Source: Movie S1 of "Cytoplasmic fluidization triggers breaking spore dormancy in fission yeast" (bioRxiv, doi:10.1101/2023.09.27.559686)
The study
The authors use spores of the fission yeast Schizosaccharomyces pombe as a model of dormant cells. They track fluorescent tracer particles inside living cells to probe the physical properties of the cytoplasm, and ask how these are regulated when dormancy is broken by glucose.

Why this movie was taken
It is part of the basic comparison of the two cell states, before any germination experiment. The cells express 40-nm GEMs, genetically encoded proteins that self-assemble into spherical particles 40 nm across and carry a Sapphire-type fluorescent protein; bright spots are these particles. Left column: vegetative cells; right column: purified spores. Top row: differential interference contrast (DIC), apparently a still image; bottom row: spinning disk confocal fluorescence, shown in grey. Fluorescence images were taken every 100 ms for 10 s (101 frames), with playback at 20 frames per second. The printed clock is in seconds. Scale bar 10 µm.

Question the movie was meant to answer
How do the 40-nm particles behave over time in vegetative cells and in spores, and does their motion differ between the two?

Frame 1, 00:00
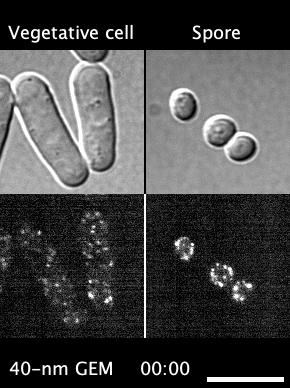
Fission yeast is shown in its two life states: growing vegetative rods, about 14 µm long, and spores, about 4 µm across, which are compact, rounded cells that fission yeast makes by meiosis when starved and that stay dormant until glucose returns. Both express GEMs, inert 40-nm protein shells somewhat larger than a ribosome. Such a particle has no known cargo or motor, so it is jostled by thermal motion and by the cell's own activity, while ribosomes, other macromolecules and organelles hinder it. How far it travels between 100-ms frames therefore probes the cytoplasm at the scale of large complexes. In other work, dormant yeast cytoplasm is often more crowded, acidic or solid-like, with low metabolic activity, so restricted motion in spores is a reasonable expectation, still untested here.

At time zero, the particles in vegetative cells are scattered along the rods, many of them faint or smeared, with dim gaps that are probably nuclei or vacuoles excluding them. The spores hold bright, densely packed spots, many near the periphery around darker interiors, perhaps occupied by organelles. Sharper spots could mean slower particles, but also clustering, higher particle density or better focus. A single frame cannot show mobility; the following frames must.

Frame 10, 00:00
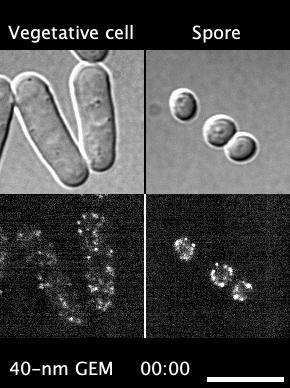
In the growing cells, the 40-nm particles are moving freely enough to reshuffle within a second, while those in the spores are held nearly in place. The vegetative pattern differs from one exposure to the next: spots appear, fade and shift throughout the rods with no shared direction, as expected for diffusion in three dimensions, including in and out of the focal plane, rather than streaming or motor transport. The dim mid-cell zone, about 2 µm across, persists while spots change around it, fitting a large excluded compartment, probably the nucleus.

In all three spores, the brightest peripheral spots keep their positions to within about 0.1-0.2 µm, with small shifts and flicker. Higher particle density alone would not keep the same spots in place, so this supports restricted mobility. The spore cytoplasm may be denser or more solid-like, but clustering of particles or trapping between organelles could also hold them, and the movie does not separate these.

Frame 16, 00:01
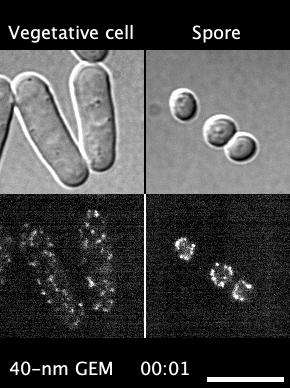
Over these 0.6 s, the vegetative cytoplasm lets its particles explore and remix, while the spore cytoplasm holds its particles almost in place. In the rods, a few spots can be followed for two or three exposures as they make short, irregular steps, but most of the starting arrangement is gone by the end. Published values for similar particles in growing fission yeast are about 0.3 µm²/s (PMC10027447), predicting displacements of 0.8-0.9 µm over this interval, enough to leave the focal plane. The brighter patch low in the right-hand rod is probably a chance overlap of particles, since it appears only in the last exposures.

In all three spores, the peripheral spots keep their relative positions while fainter interior signal flickers. Bright spots typically end within about 0.1 µm of where they started. Brief confinement is clear for the bright particles; whether they escape over longer times is not.

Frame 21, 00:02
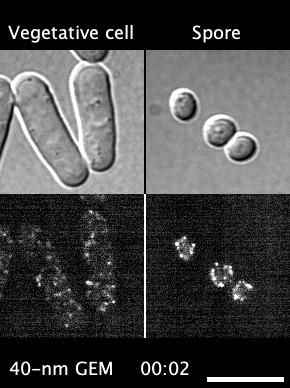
The same contrast holds for another half second: particles in the growing cells keep exchanging places, while the spores still hold their brightest particles along the periphery. In the right-hand rod, the bright patch in the lower half fades and disperses within about 0.3 s, yet bright signal returns near the same edge by the end. The dispersal supports a transient overlap rather than a stable aggregate. The return may be chance, or a pocket of cytosol between organelles and the cell edge that moving particles repeatedly enter.

In the spores, the bottom spots of the middle spore and the elongated bright spot in its touching neighbour persist throughout, but the isolated spore's lower rim is partly rearranged. Restriction is therefore strong without being absolute: some particles may still shift locally, although flicker or focus changes could mimic this. A crowded cytoplasm and narrow spaces between organelles both remain plausible causes.

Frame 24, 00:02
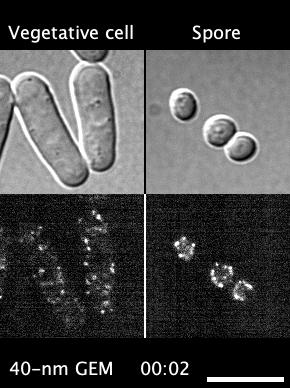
Within 0.3 s, the vegetative cells again redistribute their particles while the spores keep theirs almost in place. In the right-hand rod, the bright signal that had returned near the lower edge tightens into a compact spot, stays within about 0.2 µm and dims by the end, as a second spot appears farther down the edge in one exposure. A few other particles, such as the pair on the opposite edge and one near the lower end, barely move across the last two exposures, whereas published diffusion values predict typical steps of about 0.35 µm per 100 ms. Individual particles in fission yeast cytoplasm differ widely in diffusivity (PMC10027447), so a few slow ones among many fast ones are expected. By the end, bright particles line both edges of this rod beside a dim middle region, probably where the nucleus leaves only a thin layer of cytosol.

In the middle spore, the peripheral spots retain their arrangement throughout, and its touching neighbour keeps its elongated spot while fainter interior signal changes. The isolated spore's rim is also largely retained, so its earlier rearrangement was not the start of continuing remixing.

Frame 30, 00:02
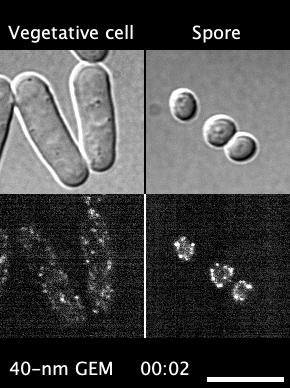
The growing cells still remix most of their particles over these 0.6 s, but not every particle moves equally. Near the upper end of the right-hand rod, the bright cluster and the pair along one edge break up or leave within about 0.3 s. Beside the dim mid-cell zone, however, a spot on one edge stays within about 0.3 µm in every exposure, less than half the 0.8-0.9 µm predicted by published diffusion values, and signal on the other edge stays within about 0.6 µm. The first is probably one of the slow particles that coexist with fast ones in this cytoplasm. The thin cytosol between nucleus and cortex could hinder it, but published tracking found no consistent slowing of GEMs near the fission yeast nucleus (PMC10027447), and successive particles at one place could look similar.

In the spores, slow particles are the rule: the isolated and middle spores keep nearly all their rim spots, while their neighbour's elongated spot becomes more compact, suggesting local movement or a focus change rather than escape.

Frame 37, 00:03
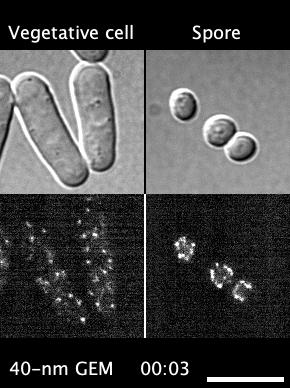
The vegetative cytoplasm goes on remixing its particles for another 0.7 s, including beside the dim mid-cell zone. In the right-hand rod, the edge pair there breaks up within about 0.3 s and the opposite spot fades, although other particles later appear along both edges. This fits the nucleus leaving a narrow layer of cytosol that particles enter and leave, rather than a trap. A row of particles at this rod's upper end also disperses within about 0.2 s. At the lower tip of the left-hand rod, signal lingers for the last 0.4 s, dim at first and brightening as it shifts about 0.6 µm; ordinary diffusion could do this.

The spores retain their rim patterns. Individual spots weaken, split or merge with neighbours in all three without the overall arrangement being lost, consistent with small local movements or focus changes.

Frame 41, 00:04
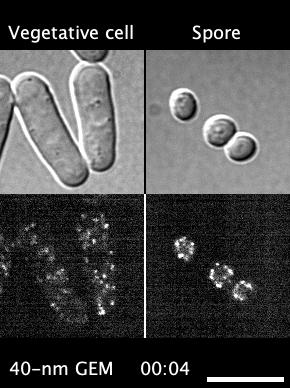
The vegetative cytoplasm keeps mixing its particles over these 0.4 s. In the left-hand rod, the bright signal at the lower tip weakens from the first 0.1 s and dissolves into haze, so the curved cell end held it only briefly. Much of that lower half now shows diffuse signal, probably particles out of focus or blurred by moving during the exposure; the right-hand rod still has sharp spots, which argues against bleaching. There, a pair along one edge beside the dim mid-cell zone stays within roughly half a micrometre for about 0.3 s before one spot is lost. Published diffusion values predict about 0.6 µm in that time, so this is no sign of slowing. Signal also gathers at this rod's lower tip and brightens, perhaps through several particles overlapping.

The spores keep their rim patterns. The middle spore's touching neighbour shows its longer rim patches resolving into more separate spots, with changes no larger than those in the other two spores, consistent with local jostling rather than escape.

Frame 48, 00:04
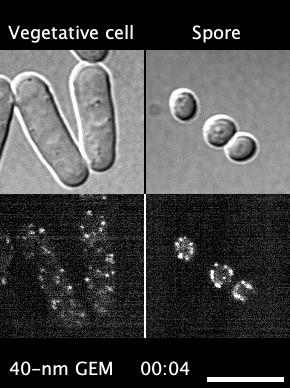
The growing cells keep mixing their particles over these 0.7 s, and the cell ends again prove to be places of brief gathering rather than trapping. In the right-hand rod, the bright cluster at the lower tip holds for about 0.2 s and is gone 0.2 s later, supporting overlapping particles over an aggregate. The left-hand rod's lower tip gathers signal, peaks and fades to haze by the end, while sharp spots return to its lower half, further evidence against bleaching. Signal on that rod's outer edge stays within roughly half a micrometre throughout. It may be a particle held near the cortex, perhaps by ER or a vacuole, or successive particles using the same pocket. Signal beside the right-hand rod's dim zone lingers for about 0.3 s, which ordinary diffusion allows.

The spores keep their rim layouts. Spots in the touching neighbour merge back into longer patches, so their earlier separation was reversible local jostling or focus change, not escape.

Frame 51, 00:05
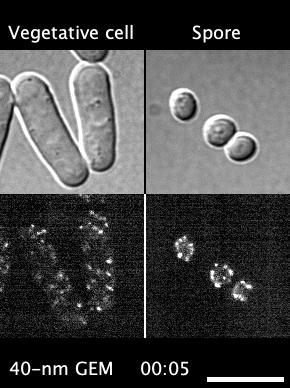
Over these 0.3 s, the growing cells replace much of their particle pattern, though some particles explore only locally. In the left-hand rod, a loose cluster along the outer edge condenses into one bright spot and is lost 0.1 s later, again favouring passing particles over an aggregate, while a spot near the upper end barely shifts. In the right-hand rod, three spots along one edge, from mid-cell downward, stay within roughly half a micrometre, whereas the opposite edge changes. Cortical ER or the narrow cytosol beside the nucleus may slow them, but the published diffusion values predict only about 0.6 µm of in-plane displacement over this time, so ordinary diffusion could produce such lingering.

The spores retain most of their rim pattern. The middle spore changes least, while spots in the isolated spore and patches in the touching neighbour alter shape and brightness without general remixing, consistent with local jostling or focus changes.

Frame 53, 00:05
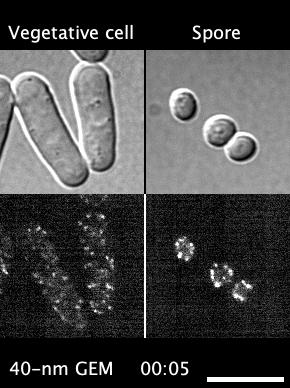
The growing cells exchange many of their particles within these 0.2 s, but some stay local along the cortex. In the right-hand rod, two of the three edge spots I followed earlier remain within about half a micrometre, while the spot between them fades. If they are the same particles, they have stayed local for about 0.5 s, when the published diffusion values predict roughly 0.8 µm in the plane. A free particle does this often enough that it says little for the mid-cell spot; the lower one has stayed within about 0.3 µm and is the better candidate for real hindrance.

In the left-hand rod, a faint streak about 2 µm long appears along the outer edge near the lower tip in the last exposure. A freely diffusing particle would cover only about 0.35 µm in 100 ms, so the streak is probably several particles aligned by chance in the peripheral cytosol, not one particle's path.

The spores retain their rim patterns, with only small changes in spot shape and brightness, so their restriction persists without visible escape.

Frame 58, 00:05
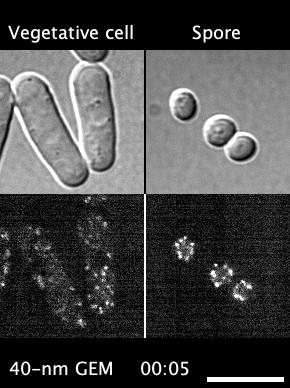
The growing cells keep remixing most of their particles over this half second, but one cortical site in the lower half of the right-hand rod holds its signal firmly. Of the two edge spots I was following there, the lower one is present in every exposure within about 0.2 µm, when published diffusion values predict roughly 0.8 µm; it may be a particle attached or hemmed in near the cortex, perhaps by ER, or fixed autofluorescence. The mid-cell one shifts by about 0.8 µm along the edge, close to ordinary diffusion. Sharp spots at this rod's upper end give way to haze within 0.1 s, return, and fade again, as expected if particles wander in and out of focus.

In the left-hand rod, the faint streak is gone in the next exposure, supporting chance alignment. Signal on the outer edge lingers and becomes a small cluster, and the lower tip brightens, probably as particles overlap.

The spores keep their rim layout. A long rim patch in the middle spore changes shape and parts of the isolated spore's rim flicker, while the touching neighbour barely changes, consistent with local jostling or focus change.

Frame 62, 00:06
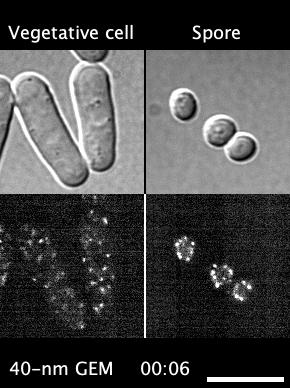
The growing cells still replace much of their particle pattern in this 0.4 s, but two cortical sites in the right-hand rod now look restrictive. The edge spot beside the dim zone stays within about 0.3 µm in every exposure, and the lower-half edge spot within about 0.15 µm, as it has for most of the past second, when the published diffusion values predict roughly 0.7 µm for 0.4 s. A single slowed particle is likely at the lower site, perhaps held by cortical ER or loosely attached, though fixed autofluorescence is possible. At mid-cell, a selected spot staying this close is less decisive, and chance is not excluded.

Elsewhere, the left-hand rod's outer-edge cluster is lost within 0.1 s, and sharp spots emerge from haze in its upper half. Signal lingers at its lower tip, and near the right-hand rod's upper end, where it brightens, but changing shapes suggest overlapping particles.

The spores keep their rim layouts, with only slight changes in brightness. For their particles restriction is general; in growing cells it appears local and exceptional.

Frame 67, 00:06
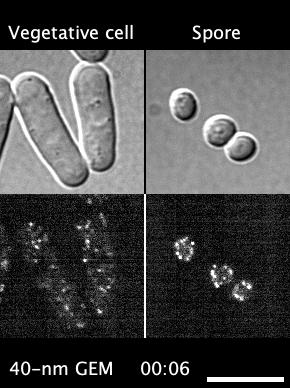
The growing cells keep remixing most of their particles over these 0.5 s, while a few places hold signal longer. In the right-hand rod, one edge spot beside the dim zone is present in every exposure within about 0.5 µm. Its counterpart on the opposite edge stays more local for about 0.3 s, then fades, perhaps leaving focus. This is compatible with ordinary diffusion beside the nucleus, where published tracking found no consistent slowing (PMC10027447). The lower-half cortical spot is the exception: it dims but remains within about 0.15 µm in every exposure, so hindrance or attachment there is likelier than chance.

Signal at the lower tips of both rods also stays within about half a micrometre, which single particles or successive particles entering these curved pockets could produce. Elsewhere, the left-hand rod's outer-edge spots shift and dissolve into haze as sharp spots emerge lower down.

The spores retain their rim layouts, with only slight changes in spot brightness and no visible escape.

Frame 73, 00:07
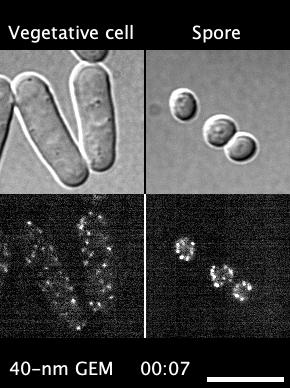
The growing cells keep exchanging most of their particles over these 0.6 s, but they also hold a few firmly, and not only at mid-cell. At the upper tip of the left-hand rod, one spot stays within about 0.3 µm in every exposure, when the published values predict roughly 0.9 µm. It lies close to a small granule in the still DIC image, so it may be a particle stuck to or hemmed in by an organelle, or granule autofluorescence. In the right-hand rod, an interior spot at the upper border of the dim zone also barely moves for about half a second, so restriction needs no cortex. The lower-half edge spot, meanwhile, stays within about 0.1 µm, whereas the edge spot beside the dim zone is lost and signal returns there by the end, as passing particles would do.

The spores keep their overall rim layouts, but the isolated spore shows its clearest local rearrangement so far: signal along its upper rim joins into a band and then disperses, and spots on its lower rim shift and change brightness. Its particles are strongly restricted but not locked in place.

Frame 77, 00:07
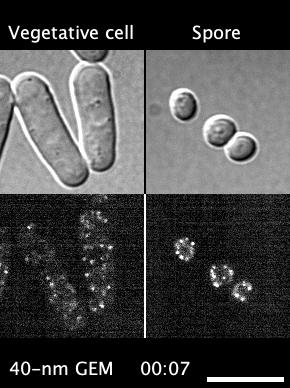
The growing cells still replace most of their particle pattern over these 0.4 s, yet some cortical sites hold particles almost as tightly as the spores do. In the right-hand rod, two spots along one edge, just above mid-cell and in the lower half, stay within about 0.3 µm and 0.15 µm in every exposure, when the published values predict roughly 0.7 µm. The lower one is the site that has held signal for more than two seconds. A single particle slowed at each site, by cortical ER or loose attachment, is more likely than repeated visits.

The left-hand rod's upper-tip spot, by contrast, now shifts about 0.6 µm inward; if it is the same particle, its hold was temporary and autofluorescence from a fixed granule is unlikely. Both bright spots toward this rod's lower end vanish within 0.1 s, while the right-hand rod's lower-tip signal gathers into a row, then separates, fitting passing particles.

The spores keep their rim layouts, with only slight changes in spot brightness.

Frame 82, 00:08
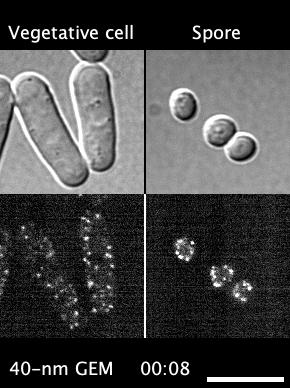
The growing cells keep remixing most of their particles over this half second, but the two cortical sites in the right-hand rod still hold theirs. The lower-half edge spot stays within about 0.1 µm in every exposure and the one just above mid-cell within about 0.5 µm, when the published values predict roughly 0.8 µm. The lower site has now been occupied for about 3 s, which makes repeated visits unlikely and favours a particle attached or tightly hemmed in there, probably by cortical ER, though fixed autofluorescence is possible.

Other holding is temporary. At the left-hand rod's upper tip, one spot of a pair barely moves for 0.3 s and is then gone. At its lower end, haze resolves into sharp spots as particles probably enter focus. By the end, particles line both flanks of the right-hand rod's mid-region, consistent with exclusion by the nucleus.

The spores keep their rim layouts, with only slight changes in brightness.

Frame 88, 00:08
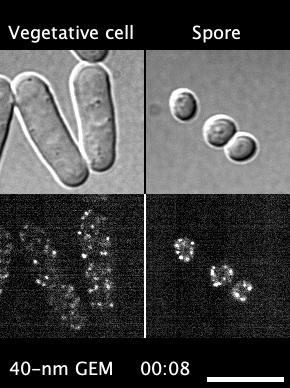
The growing cells go on remixing most of their particles over these 0.6 s, while the held particle in the right-hand rod's lower half stays where it was. That edge spot is present in every exposure within about 0.15 µm and brightens toward the end, perhaps as another particle overlaps it, when published values predict about 0.9 µm for free diffusion. Attachment or tight caging near the cortex therefore remains the best reading, with fixed autofluorescence not excluded. The spot just above mid-cell on the same edge, by contrast, moves up to about 1 µm toward the upper end, so its hold was temporary. On the opposite edge, a bright lower-half spot stays within about half a micrometre for 0.4 s, then breaks up or is replaced. There, at mid-cell, what may be one particle slides about 0.7 µm toward the lower end, then about 1.2 µm back, close to ordinary diffusion along the thin peripheral cytosol.

In the left-hand rod, a row of sharp spots forms along the lower half, then gives way to haze, probably as particles leave focus.

The spores keep their rim layouts, with only small changes in spot shape and brightness.

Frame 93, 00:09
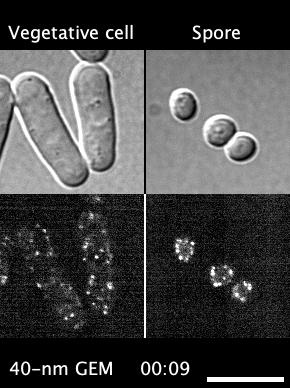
The growing cells keep remixing most of their particles over this half second, and even the best-held site is disturbed. In the right-hand rod's lower half, the edge signal that had stayed almost still for more than 3 s is displaced by about 0.5 µm for 0.2 s, then bright signal sits close to the old place again; either the particle strayed and returned, or others now overlap it. Higher up, a bright edge spot beside the upper part of the dim zone barely moves for 0.2 s. What is probably the same particle then slides about 1.2 µm along the cortex toward the upper end, while its counterpart on the opposite flank drifts about 1 µm inward, onto the dim zone. Both displacements match or exceed the roughly 0.8 µm predicted from the published values, so mid-cell shows no lasting hold.

In the left-hand rod, a spot on the outer edge in the lower half stays within about half a micrometre in every exposure. Cortical ER may hinder it, but chance is not excluded. The bright spots nearer that rod's middle are gone within 0.1 s.

The spores keep their rim layouts, with only small changes in spot brightness and shape, so no particle visibly makes a comparable excursion.

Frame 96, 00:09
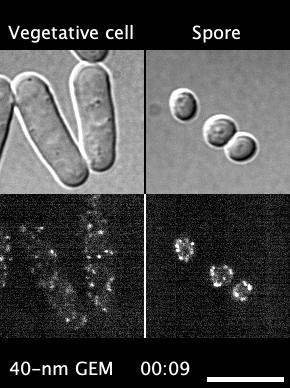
The growing cells renew much of their particle pattern over these 0.3 s, but scattered particles explore very little, without a common location. In the right-hand rod, the particle that moved inward now stays over the upper part of the dim zone, probably against the nucleus, and shifts only about 0.4 µm; one near the lower tip and one on the upper inner flank of the left-hand rod are similarly local. The published values predict roughly 0.6 µm, so ordinary diffusion can produce a few such slow performers, although organelles may hinder them.

Other holding ends here. The left-hand rod's outer-edge spot weakens after 0.1 s and dissolves into haze, so any hindrance there was temporary. The right-hand rod's bright lower-half edge spot barely moves for 0.2 s, then spreads into weaker spots along the cortex, suggesting that several particles overlap at this site.

The spores keep their rim layouts almost unchanged: restriction there is shared by nearly all bright particles, not by a scattered few.

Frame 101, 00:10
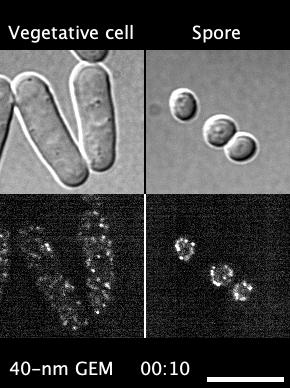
The growing cells end the movie still remixing most of their particles, but one particle stands out as nearly still. In the right-hand rod, the interior spot lying over the upper part of the dim zone stays within about 0.2 µm in every exposure, when the published values predict roughly 0.8 µm in the plane. It entered a region that had been almost empty of particles for much of the movie, so it may be attached to or hemmed in by the nuclear envelope or nearby ER, above or below the nucleus; because it arrived by moving in, fixed autofluorescence is unlikely. Bright signal is also back at the lower-half edge site, within about 0.4 µm of its old place. The rest of that rod changes quickly: a row of spots lines its upper edge in one exposure and is rearranged 0.1 s later. Spots linger for about 0.4 s at both lower tips, again short of trapping.

The spores keep their rim layouts to the end, with only small shifts and flicker. Across the 10 s, then, 40-nm particles are broadly mobile in growing cytoplasm and broadly restricted in spores. Whether crowding, a more solid-like state or confinement between organelles is responsible cannot be decided here.

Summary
Fission yeast keeps its cytoplasm in two physical states here. In growing cells, 40-nm GEMs, which have no known cargo or motor, move through the cytosol in irregular steps without shared direction, spreading at about 0.3 µm²/s, as published for this species (PMC10027447). They work around a dim zone about 2 µm across at mid-cell, probably the nucleus, and other gaps. Most of the pattern turns over within about 0.5 s, and the arrangements at 0, 2, 5, 7 and 10 s bear little resemblance to one another. Spots gather at cell tips and along the cortex but usually disperse within a second, favouring passing particles over stable aggregates. Total signal in the rods stays steady, so bleaching does not explain the turnover.

In spores, bright particles sit mostly around a darker interior and keep a recognisable rim layout from 0 to 10 s. A bright spot typically shifts by less than 0.1 µm in half a second and about 0.25 µm in nine seconds, roughly a hundredfold slower spreading than in rods. Spots flicker, merge or creep locally, with the clearest rearrangement in the isolated spore near 7 s, but without general remixing. No loosening common to the three spores is visible, as expected before germination is triggered.

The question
The movie clearly shows that motion differs: 40-nm particles are broadly mobile in vegetative cells and strongly restricted in spores. Pattern similarity half a second apart is about 0.3 in rods and 0.90-0.96 in spores. Spore spots do move: two rim spots, one in the middle spore and one in its neighbour, creep about 0.7 µm over 8-10 s. Small cell size alone cannot explain the restriction, because rods cover that distance in half a second, and in the companion germination movie still-rounded cells 1-2 h after induction remix their particles much faster than those at 0 h.

The answer is partial on cause. Dense, overlapping spots limit tracking, only a few cells are shown, and crowding, a solid-like cytoplasm, clustering or confinement between organelles remain possible. A review reports that proteins of about 5 nm still diffuse rather freely in these spores and that trehalose is a proposed cause (PMC12109108); this movie tests neither.

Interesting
1. Spore particles favour the periphery. Nucleus, vacuoles or storage bodies may fill the centre, leaving thin channels of cytosol that themselves restrict motion. The pattern is clear in this focal plane; the cause is a guess. Z-stacks with organelle markers, or electron tomography, would test it.

2. Restriction may vary between spores. Over 5 s the middle spore's touching neighbour keeps its pattern best, while the middle and isolated spores change more, perhaps reflecting different depth of dormancy or age. Confidence is low, because three spores, flicker and focus could mimic it. Tracking many spores, then timing each one's germination after glucose addition, would test it.

3. Growing cells hold an occasional particle almost still. One edge site in the right-hand rod's lower half kept its spot within about 0.2 µm from 5 to nearly 9 s, and a particle that moved onto that rod's dim zone then stayed within about 0.2 µm for the last half second. Stays within 0.2 µm for 0.4 s are several times commoner than uniform diffusion predicts, fitting the wide spread of GEM diffusivities reported in this yeast, which showed no consistent slowing near the nucleus or tips (PMC10027447). Confidence is high that these spots were still, low on cause. GEM-free controls would exclude autofluorescence at the edge site; two-colour tracking with an ER marker would test trapping.

